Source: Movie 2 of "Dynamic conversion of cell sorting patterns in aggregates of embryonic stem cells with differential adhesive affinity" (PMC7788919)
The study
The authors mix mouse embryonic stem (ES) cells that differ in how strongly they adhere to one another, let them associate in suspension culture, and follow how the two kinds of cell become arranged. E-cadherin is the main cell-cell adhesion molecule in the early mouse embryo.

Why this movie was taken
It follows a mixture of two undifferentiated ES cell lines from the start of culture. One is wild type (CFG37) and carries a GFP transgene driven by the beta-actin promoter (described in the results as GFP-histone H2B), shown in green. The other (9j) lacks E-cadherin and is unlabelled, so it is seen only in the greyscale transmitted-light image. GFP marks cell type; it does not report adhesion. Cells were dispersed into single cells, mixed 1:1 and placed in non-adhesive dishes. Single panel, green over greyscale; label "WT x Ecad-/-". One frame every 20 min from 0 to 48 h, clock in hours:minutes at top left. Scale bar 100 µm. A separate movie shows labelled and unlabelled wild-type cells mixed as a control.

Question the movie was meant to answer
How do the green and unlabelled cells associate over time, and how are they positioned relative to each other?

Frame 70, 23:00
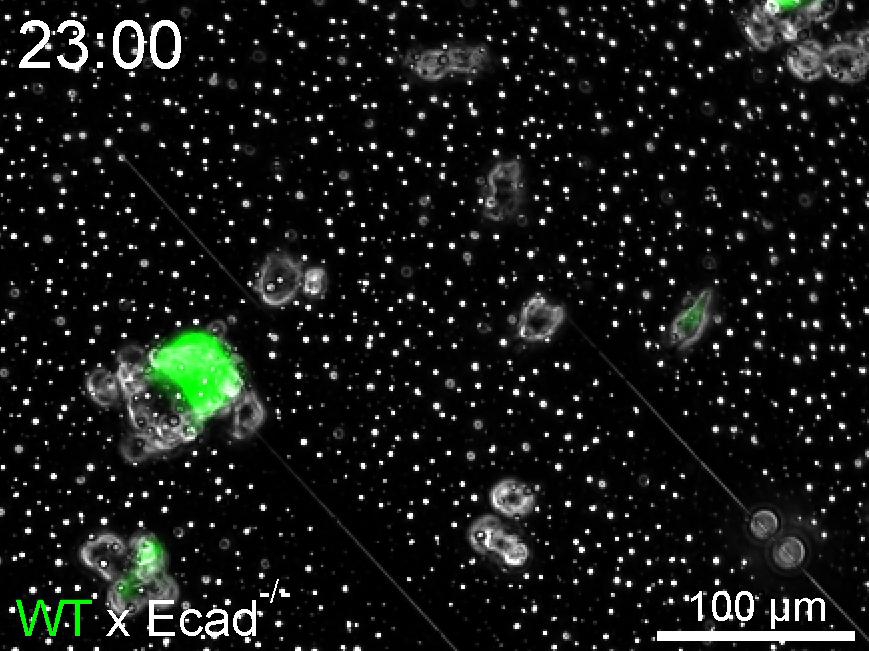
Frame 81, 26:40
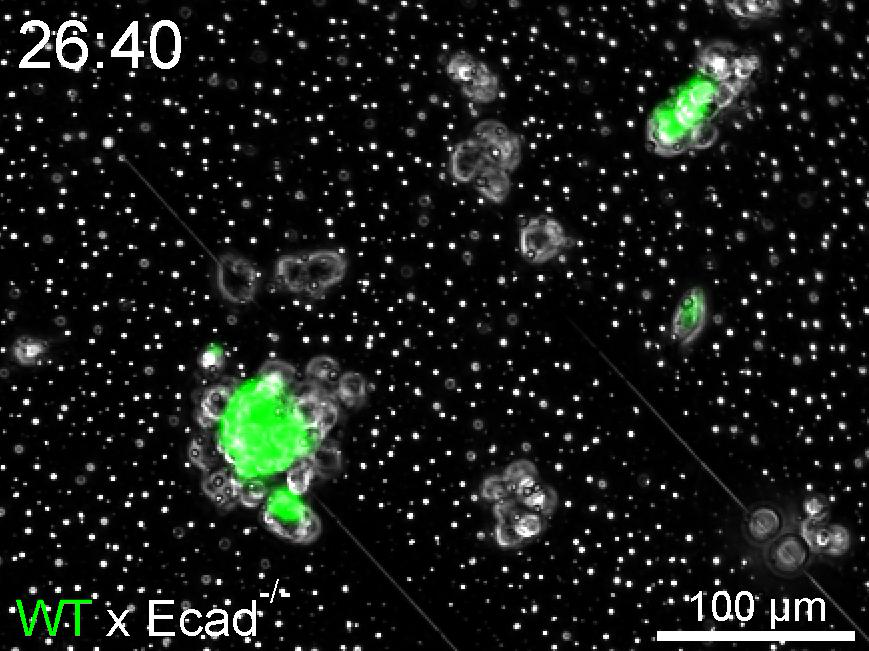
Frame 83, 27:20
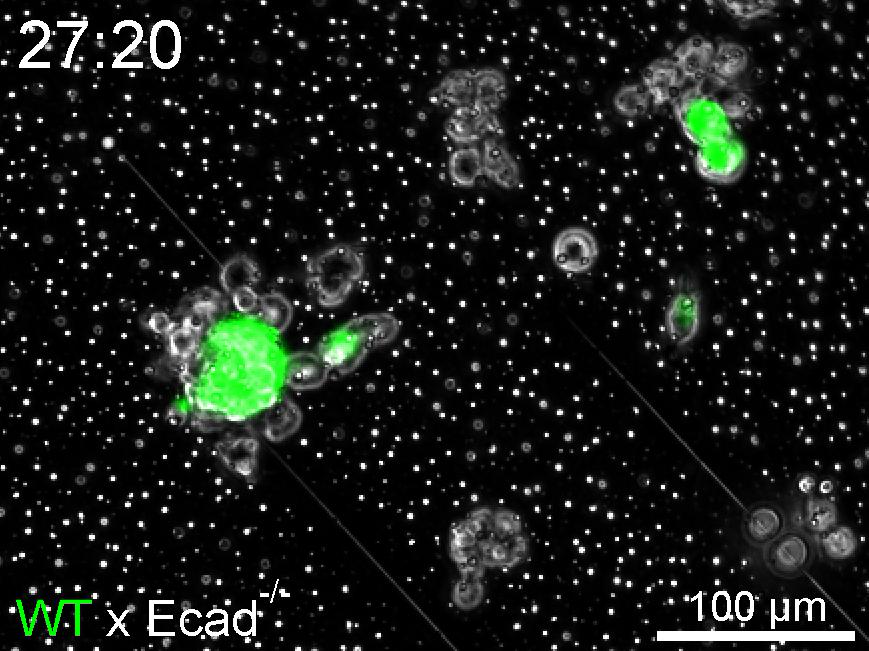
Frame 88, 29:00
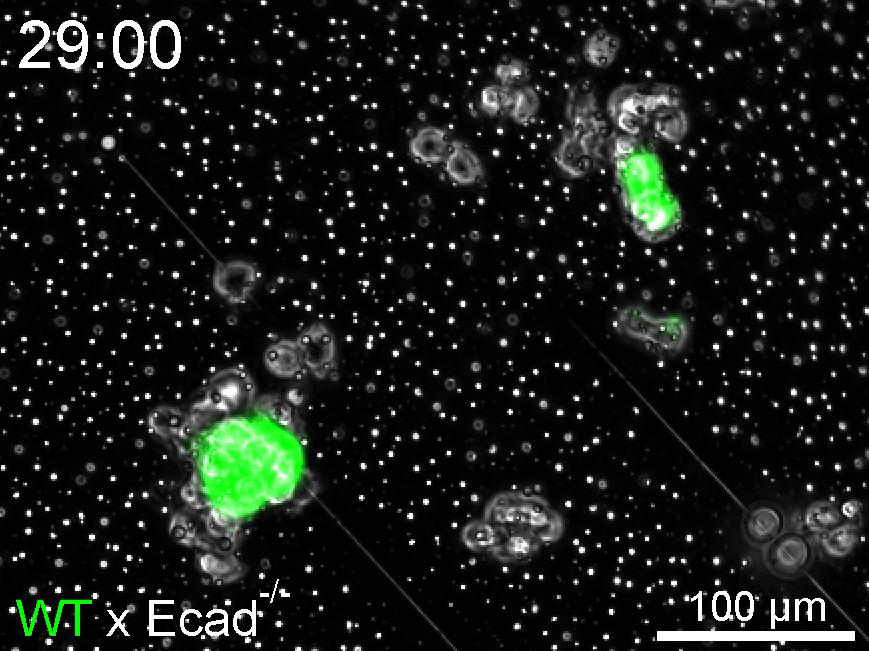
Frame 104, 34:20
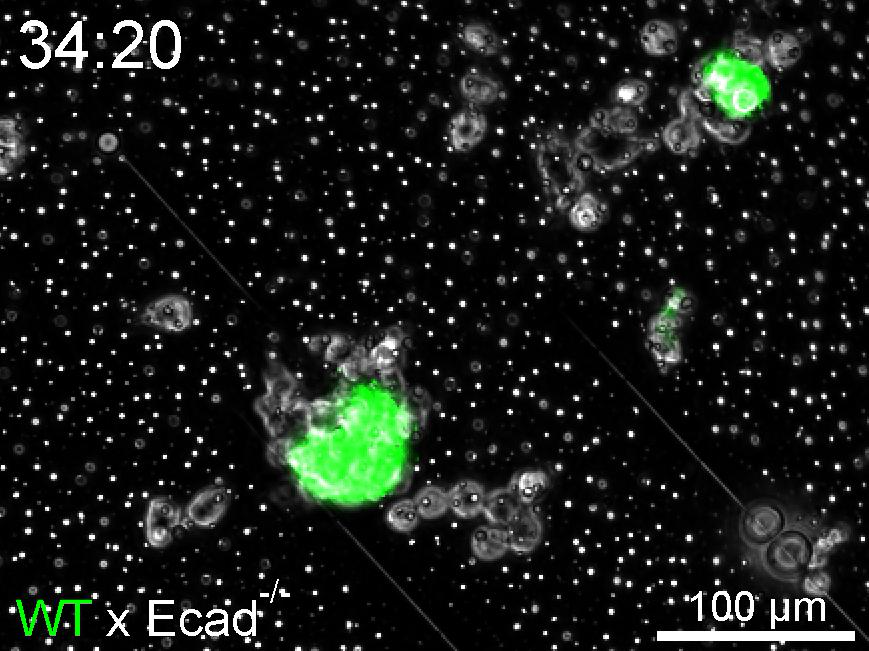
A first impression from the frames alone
The cohesive wild-type mass stays cup-shaped around E-cadherin-null cells instead of rounding up. Seen: a notch or crescent filled with unlabelled cells returns at 20:20, 31:20-35:00, 37:40-40:20 and 42:20-43:20, between views in which the mass looks round. It predates capture of the second wild-type group. Established: a cohesive, liquid-like tissue with weak outer neighbours should minimise its surface and form a ball with the weaker cells outside. Inference: the unlabelled plug blocks closure, wild-type cells are starting to spread around the plug (the reverse of the expected order), or the aggregate has stiffened and no longer flows. Turning confounds the apparent closures, but the recurrence is hard to dismiss.

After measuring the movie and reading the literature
Wild-type stem cell mass cups weakly adhesive cells
In one of three tracked clusters, a mass of strongly sticking stem cells repeatedly showed a hollow holding weakly sticking cells over about 17 hours, which fits a partial stage of the inside-out rearrangement that the paper itself reports, although the cause was not tested.

The tests that would decide the cause (depth in three dimensions, advance of the wild-type rim, removal of the null cells) cannot be run on this widefield movie. The reader's claim that the cup predates capture of the second green group is only weakly backed: a crescent is visible in frames 60-63, but 2 of 16 frames in 59-74 pass 5 um and the direction is no steadier than in controls.

What stands is a later, recurring notch. From frame 88 the main mass has a notch deeper than 5 um in 36 of 58 frames, against 16 of 55 and 12 of 55 for two Movie 3 cores. Unlabelled cells fill it, and its direction drifts coherently. This is 1 of 3 tracked cores. Scaled to size the contrast is smaller, and the larger fused Movie 3 mass passes 5 um in 9 of 18 frames.

The round views are best read as the same body turned end-on. Projected area jumps by 22% in one step, and area changes follow the short axis (rho 0.82) more than the long axis (rho 0.30). This is inference: the typical area step is no larger than in a Movie 3 core, and brightness gives no clear support.

Of the reader's causes, stiffening is least likely. In the one large fusion measured, in Movie 3, a 31 um neck closes to 6.5 um in 2 h 20 min, so such tissue can flow. Partial wrapping of the null clump and passive blocking by it remain, and the movie cannot separate them. Notch depth does not grow steadily, which speaks against visible advance.

Partial wrapping is favoured because 2 of 4 other null mixtures show it: Movie 8 develops a surface crescent by 45-50 h, and Movie 6 has a shell open in some planes. Movie 3 and Movie 4 do not. The wild-type control also has green crescents, which were not counted.

The paper's main claim is this reversal, with wild-type cells coming to envelop null cells, and Figs 4a, 5d and 7b show partial shells. Fig 6 was not opened. The nearest other paper opened found bordering rather than enveloping in a different pair. What is left as new is small: Movie 2, cited for core-and-cloud sorting, already contains a cup in one aggregate, which might begin at 19-20 h. Three-dimensional imaging of many aggregates would be needed to test that.

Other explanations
1. Clump of null cells passively blocks closure, about 30%. For: the notch holds null cells whenever it is seen; depth does not grow steadily. Against: it needs a weakly adhesive clump to resist rounding. Not separable from partial wrapping here.
2. Unfinished fusion of wild-type groups, about 13%. For: the deepest notches come after groups join at 75-87. Against: in the 1 large fusion measured (Movie 3), the neck falls from 31 to 6.5 um in 2 h 20 min (frames 113-120) and axis ratio rises from 0.38 to 0.80 in 6 h 40 min (113-133), whereas the main notch recurs for about 17 h. It was not followed as one unbroken notch, so repeated small additions are not excluded.
3. Stiffened tissue, about 3%. Against: the same fusion shows wild-type tissue flowing at 37-44 h, in another aggregate.
4. Convex core with null cells above or below, or a display artefact, about 4%. Against: the outline is concave at three thresholds and the direction drifts smoothly. For: saturation and bead overlay distort single frames.
Not tested: whether cups are equally common in wild-type mixes. Movie 1 shows some green crescents, so the reader's refuting condition is not ruled out.

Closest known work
PMC7788919 (source, opened): nearest. Same cells, partial then full wild-type shell round null cells. It differs in that Movie 2 serves only for core-and-cloud sorting and its cup is not described. Left as new: only the presence of the cup in this one aggregate and its possible early start.
PMC3925315 (opened in passages): same lines; wild type at the core with null cells outside; E-cadherin-null with N-cadherin-null mixes mostly segregate and border (82%) rather than envelop (17%), a different pair, in fixed samples.
PMC3196507 and PMC7387529 (abstracts only): simulations of sorting by differential adhesion; spheroid fusion beyond the liquid-drop model. Background only.

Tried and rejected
Noise alone as the cause of the late notch (direction coherent over hours). Stiffening and slow fusion as general causes (1 fusion in Movie 3). Total green as a rotation test: residual scatter equals that of area (0.078 each), uninformative because the display saturates. Mean green against area: not significant. Central dimple as a mark of an end-on cup: only Movie 3 frames 62-64 (ratio 0.57-0.75), so not general. Size-scaled depth: weaker contrast than raw depth. A check returned no output and is not used. Not run: scoring crescents in the wild-type control, the upper-right green mass of the main movie, and the same area-axis test in Movie 3.

